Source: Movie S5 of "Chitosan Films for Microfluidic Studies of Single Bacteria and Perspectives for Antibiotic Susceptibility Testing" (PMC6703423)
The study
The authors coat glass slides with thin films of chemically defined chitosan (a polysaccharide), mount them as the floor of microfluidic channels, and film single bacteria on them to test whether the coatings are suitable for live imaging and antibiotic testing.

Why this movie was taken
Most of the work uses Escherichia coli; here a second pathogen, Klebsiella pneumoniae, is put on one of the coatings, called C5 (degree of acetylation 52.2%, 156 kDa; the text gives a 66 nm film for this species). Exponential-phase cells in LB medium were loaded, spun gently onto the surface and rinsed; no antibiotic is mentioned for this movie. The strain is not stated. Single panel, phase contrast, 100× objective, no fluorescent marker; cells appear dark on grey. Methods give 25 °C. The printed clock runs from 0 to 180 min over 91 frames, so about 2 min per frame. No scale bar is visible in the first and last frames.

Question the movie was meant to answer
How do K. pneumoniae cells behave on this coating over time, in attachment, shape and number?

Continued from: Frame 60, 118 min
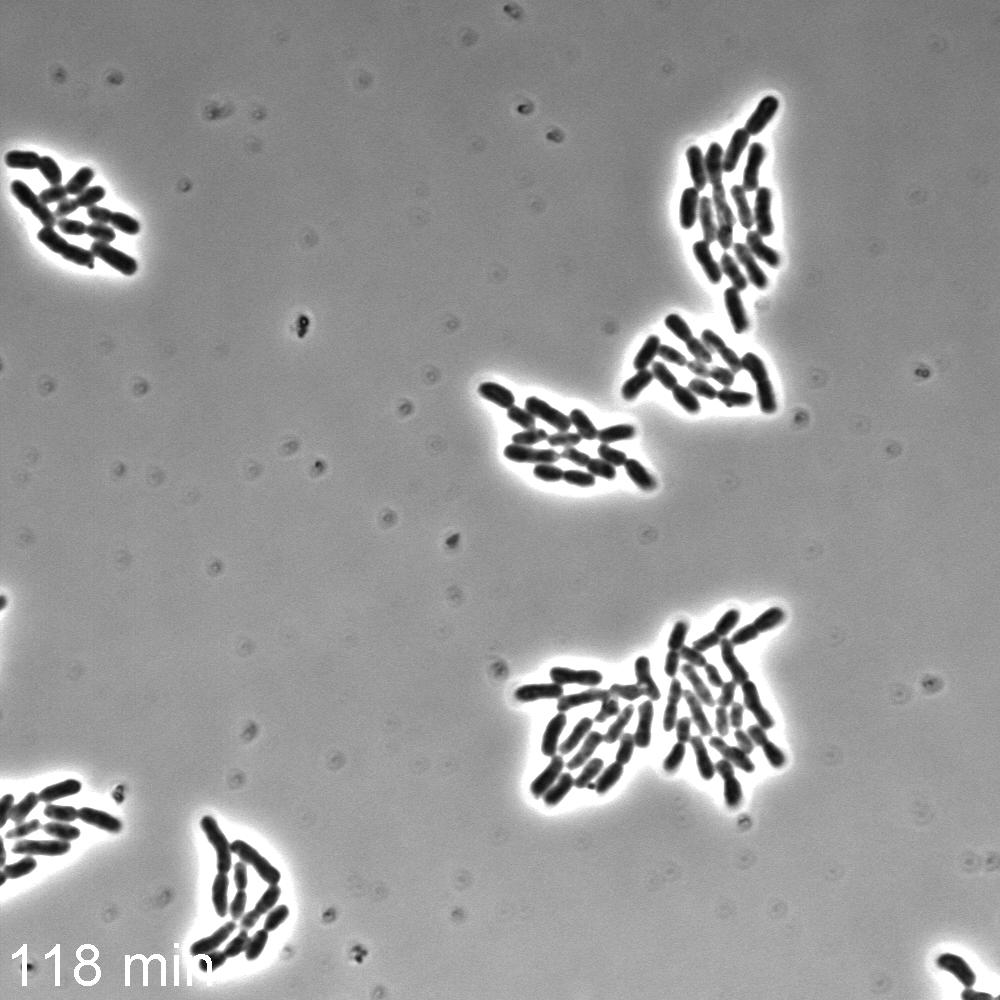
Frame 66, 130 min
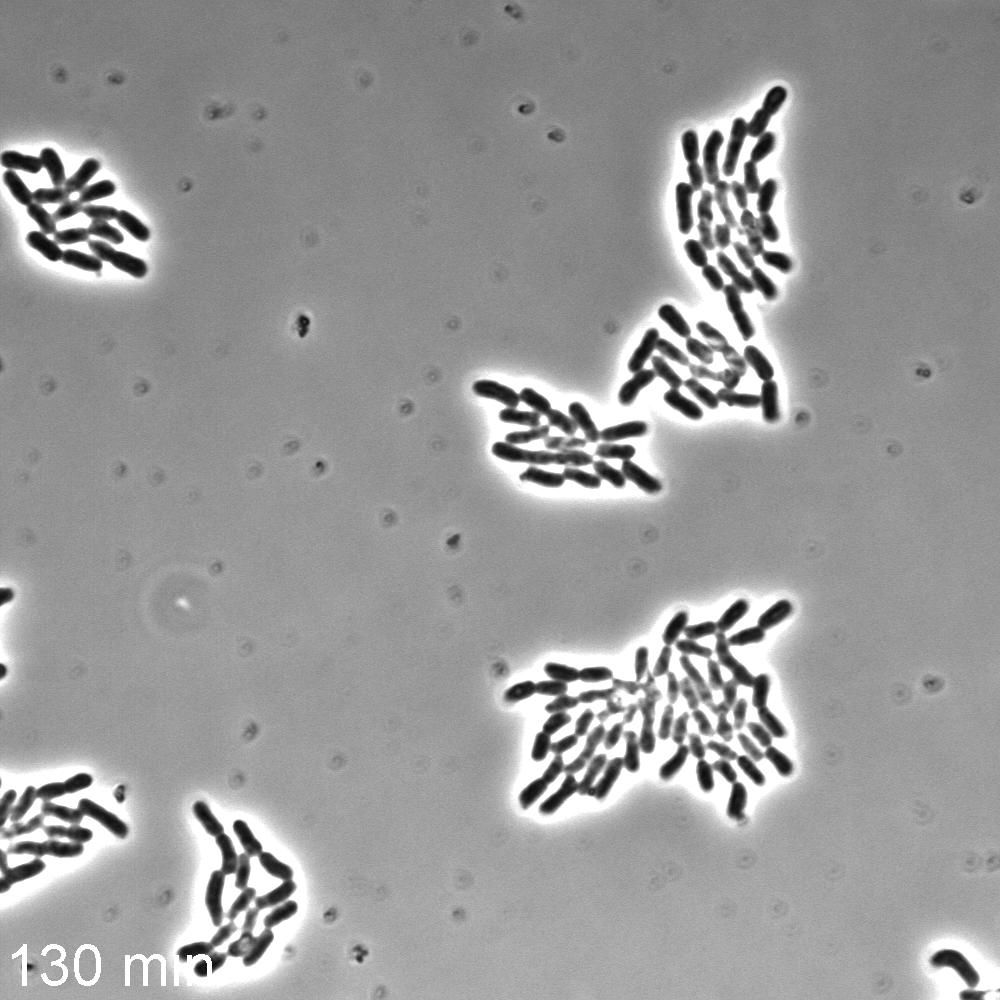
Growth continues, but crowding is now lifting groups of inner cells off the film. The V-shaped and lower right colonies have merged. From about 124 min, cells at their junction lose their dark outlines and become a mottled patch with bright points, still present at 130 min. Similar patches develop inside the horizontal and upper right groups, and one inner cell of the lower left group becomes ring-like, while outer cells stay dark and flat. Probably, inner cells elongate with nowhere to slide, so compression tilts or overlaps them. *E. coli* colonies under agarose start their second layer near the centre, or where two growing colonies collide (PMC4208374), which matches these sites. Lysis of a few inner cells cannot be excluded, because crowded halos hide outlines.

Division has returned to the V-shaped and upper right groups: the V's two top-left sisters have each split, and the upper right tip cell is split or deeply cleft. The lower-left crescent's long upper cells also divide. The pale spot passes to one of the V's new tip cells, which otherwise remains dark and intact.

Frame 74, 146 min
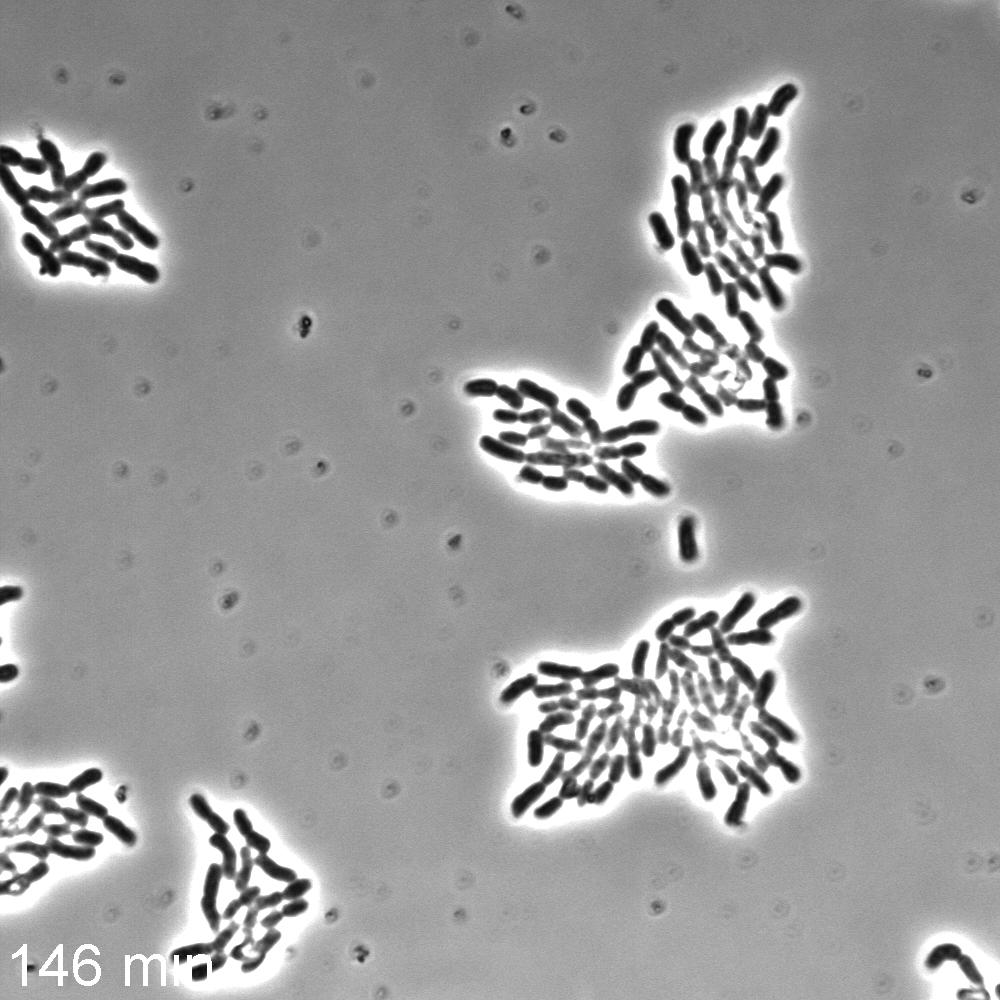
Rods from the liquid are now settling on C5, so arrival as well as division adds cells. One lands slightly out of focus beside the upper right colony at about 136 min and is dark and flat by 138 min; another appears by 144 min on bare film between the diagonal group and the merged colony, and holds its place. They may be daughters shed by colonies or cells carried from elsewhere, so complete retention of daughters can no longer be assumed.

At the V-shaped and lower right junction, the mottled patch resolves into dark rods by 144 min. This favours reversible tilting over lysis there, although a lost cell would also relieve crowding. Bright gaps now open in the lower right half, and the horizontal group's patch sharpens into pale, curved outlines. Those cells could be tilted or damaged.

Outer cells of the horizontal and diagonal groups are divided or cleft again, about 30 min after their last wave, so the cell cycle there has not obviously slowed. Spreading has: the merged colony's footprint widens only about 14% in 16 min, where a 33-35 min doubling predicts nearly 40%. In *E. coli*, colony area growth changes abruptly as a second layer forms (PMC4208374), so some new mass is probably going upward, though shedding would also reduce spread. The V's tip cell has lost its pale spot and looks intact.

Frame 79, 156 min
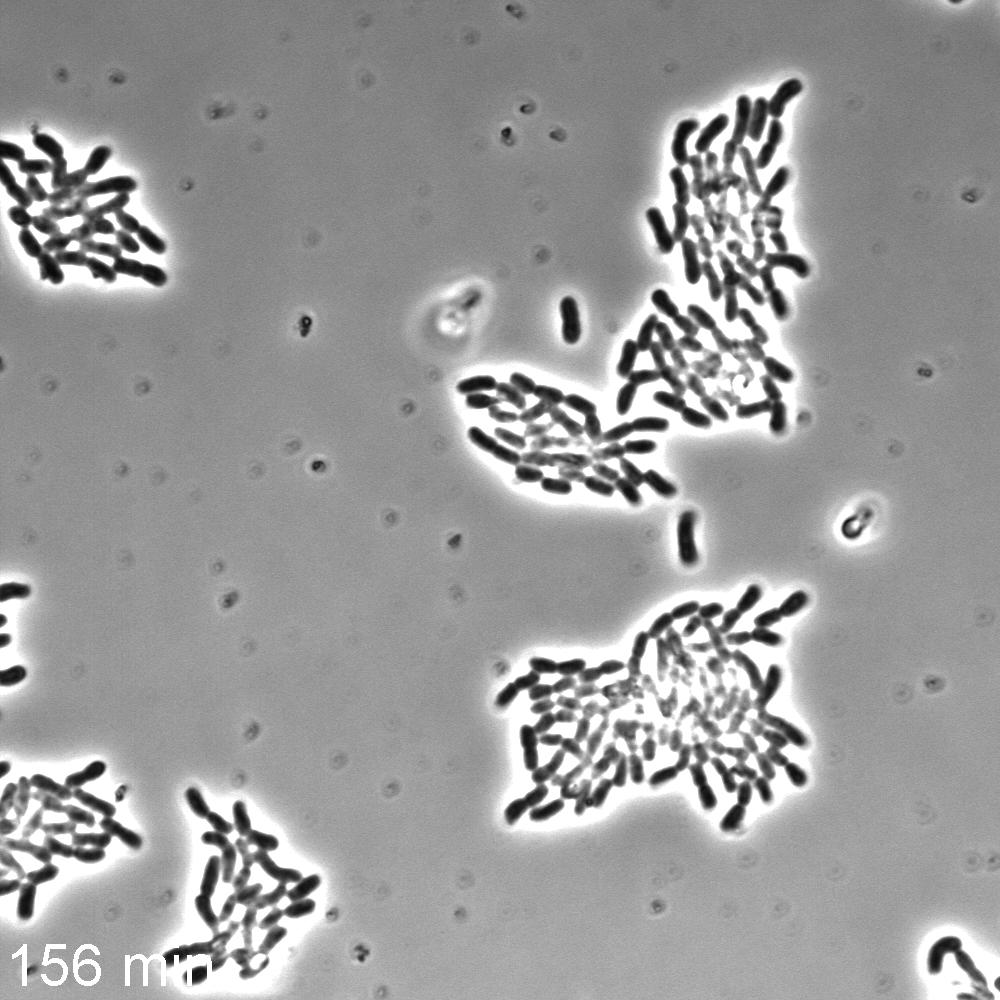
Settling from the liquid has sped up, and the film is catching cells in several ways. A rod probably joins the left tip of the diagonal group by 152 min, after a blurred cell hovered there at 150 min. By 152 min a cell or pair also sticks to bare film right of centre, and it holds its place with one end bright and out of focus, so it is probably attached by one pole and tilted. A flat rod appears left of the horizontal group by 154 min, and a blurred clump above the diagonal group at 156 min has yet to settle. The rod that landed by 144 min has lengthened by roughly 25%, a pace that would double it in about 35 min, so arrivals grow as fast as the established population.

Attached colonies still expand: outer V cells are newly cleft, the left-edge colony pushes a rod outward, and the merged colony widens about 17% in 10 min, faster than over the last interval. Crowding continues to disturb inner cells. Pale, overlapping outlines spread in the upper right and V-shaped groups, and mottling returns near the lower junction, so the earlier relief was temporary. Tilting or stacking remains likelier than lysis, but lysis cannot be excluded for the horizontal group's bright, curved outline.

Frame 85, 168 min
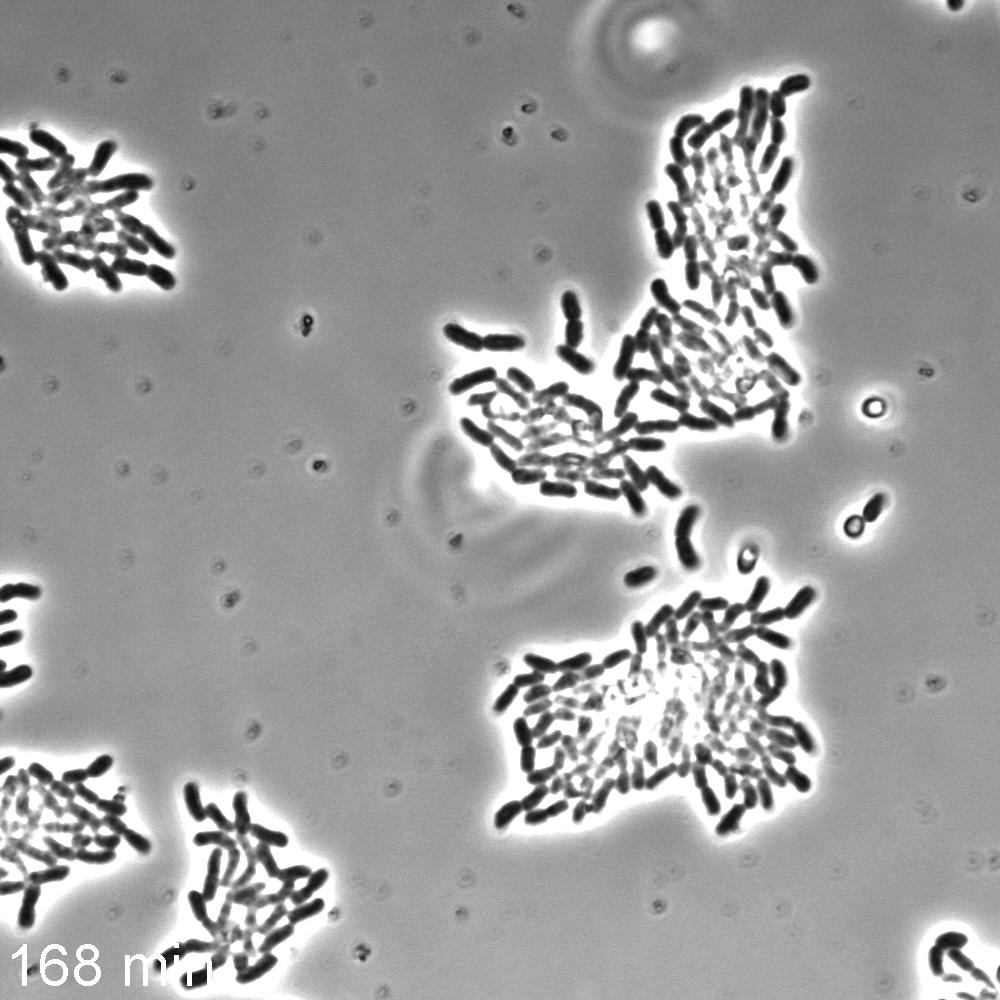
Cells from the liquid now land every few minutes, often standing on a pole. The clump above the diagonal group lies flat as an end-to-end pair by 158 min. Two cells reach bare film by 162-164 min but stay ring-shaped, as expected of rods seen end-on. The tilted body right of centre proves to be a pair: one sister is now dark and flatter, the other still upright. A cell joins the end of the lone rod left of the horizontal group by 166 min, and another lands beside the merged colony by 168 min. The arrival that landed by 144 min is longer, bent and notched at midcell, so settled cells move on through their cycle.

The horizontal group's bright, curved outline has become a similar ring, which favours tilting over lysis. Pale patches spread in the diagonal and merged colonies. The merged colony's footprint widens only about 14% in 12 min, about half of what its earlier doubling predicts. The lone arrivals still lengthen at a pace that would double them in 33-36 min, so general starvation is unlikely; growth is probably going upward or cells are shedding, unless crowding slows the interior alone. Shedding could supply the new arrivals, but no cell is seen leaving.

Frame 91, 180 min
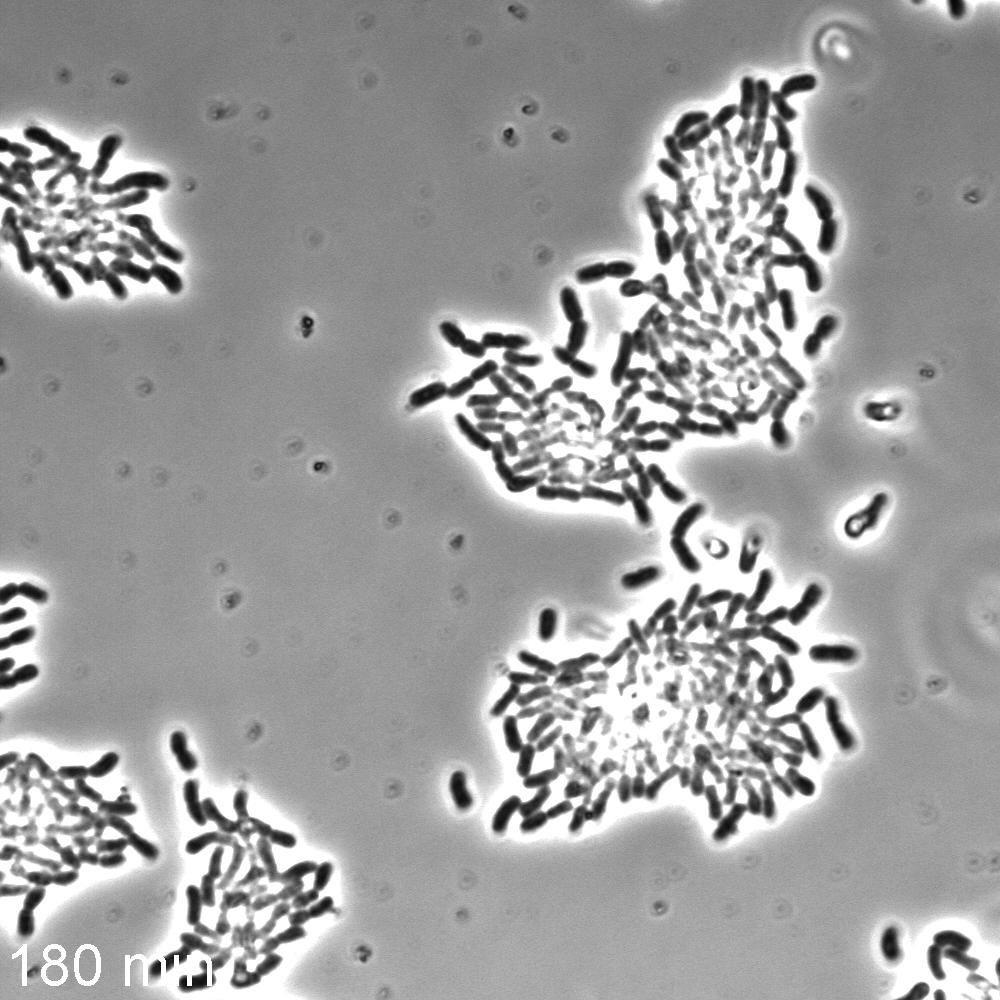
Recruitment from the liquid now rivals division at colony edges: about ten cells or pairs settle on C5 in 12 min, several after hovering out of focus beside their landing sites. Many land against colonies, as expected if crowded upper cells shed and resettle locally, but others reach bare film and no cell is seen leaving. Multiplication in the liquid could also supply them.

The ring-shaped cell on bare film at far right shows an elongated side by 178 min, and the upright sister in the nearby pair tips over too. This supports polar attachment followed by laying down, not lysis. Another arrival still stands ring-like.

The merged colony's footprint widens about 15%, partly through cells landing against its rim, though the earlier 33-35 min doubling time predicts over 25% more cells. Its interior becomes a mosaic of rounded, overlapping bodies, so growth is probably going upward, with shedding or slower growth in the crowded interior also possible. The horizontal group now joins both the upper right and diagonal groups.

Over 3 h, C5 supports attachment, division and largely normal rod shape. Its retention of daughters remains uncertain, and later counts mix division with immigration.

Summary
*Klebsiella pneumoniae* rods elongate, build a septum at midcell and split, while adhesion to the chitosan film resists outward sliding. Seven attached rods or pairs, several already constricting at 0 min, entered this cycle without obvious delay. By 46 min they formed small groups whose sisters had hinged or slipped alongside each other, giving compact arrays rather than chains. In the seven groups, cells rose from roughly 23 at 46 min to 75 at 106 min and 100-110 at 118 min, a doubling time near 33-35 min after about 40 min for the founders' first elongation, with division bursts staggered among colonies.

A first inner cell looked end-on at about 112 min, and from about 124 min crowding changed the system. Inner cells turned pale, mottled or overlapping at the junction of two colliding colonies and inside the horizontal and upper right groups, while edge cells stayed dark and flat, probably because compression tilted cells off the film and began a second layer. The merged colony then spread at only about half the expected rate over most of the remaining time. From about 136 min rods from the liquid also settled, some first standing on a pole, and lone arrivals went on lengthening at a 33-36 min doubling pace. By 180 min neighbouring colonies had merged, interiors were disordered, and arrivals rivalled division at the edges.

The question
The movie answers partly. Attachment: the founders and their early daughters stay on C5 while rearranging (0, 46, 106 min), and later arrivals stick too (146, 180 min). Whether all daughters stay is unclear, since crowded cells may shed, though none was seen leaving. Shape: cells remain mostly straight or gently bent rods, with no sustained filamentation or clear lysis, but many inner cells cannot be judged after about 124 min. Number: growth is close to exponential to about 118 min; later counts mix division, immigration and hidden layers. The authors' *E. coli* movies on C5 show the same sliding into compact arrays and, later, pale, mottled patches inside crowded colonies, so these behaviours are not special to this species. Without bare glass or another coating for comparison, the movie shows that C5 permits growth, not what the film itself contributes.

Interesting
1. Doubling in 33-40 min seems fast for 25 °C. *E. coli* in two of the authors' other movies on chitosan also doubles in area in roughly 43-52 min, so the samples were probably warmer than stated, rather than this strain being unusual. I am fairly sure of the rate, unsure of the cause. Log temperature in the channel and compare tracked lineages with liquid cultures at 25 and 37 °C.

2. Colony centres become pale and overlapping while edges stay flat, with relief and recurrence at one junction (124-156 min), and spreading slows though lone arrivals do not. This could mark a mechanical switch to vertical growth. In *E. coli* under agarose, second layers start near the centre or where colonies collide (PMC4208374), and adhesion force sets the colony size at which they begin (PMC5856753). Tilting is likely; some lysis is possible, and crowding halos alone make inner cells paler. Use confocal z-stacks of membrane-labelled cells with propidium iodide, and vary the film's acetylation.

3. Several arrivals look ring-shaped, then two tip toward the film (162-180 min), suggesting attachment by a pole before the side wall. Polar adhesin, fimbriae or uneven capsule could cause this, or simply settling geometry. I am moderately sure of the sequence, not the cause. Test capsule and fimbrial mutants, and label colonies before mixing to find whether arrivals are shed daughters.

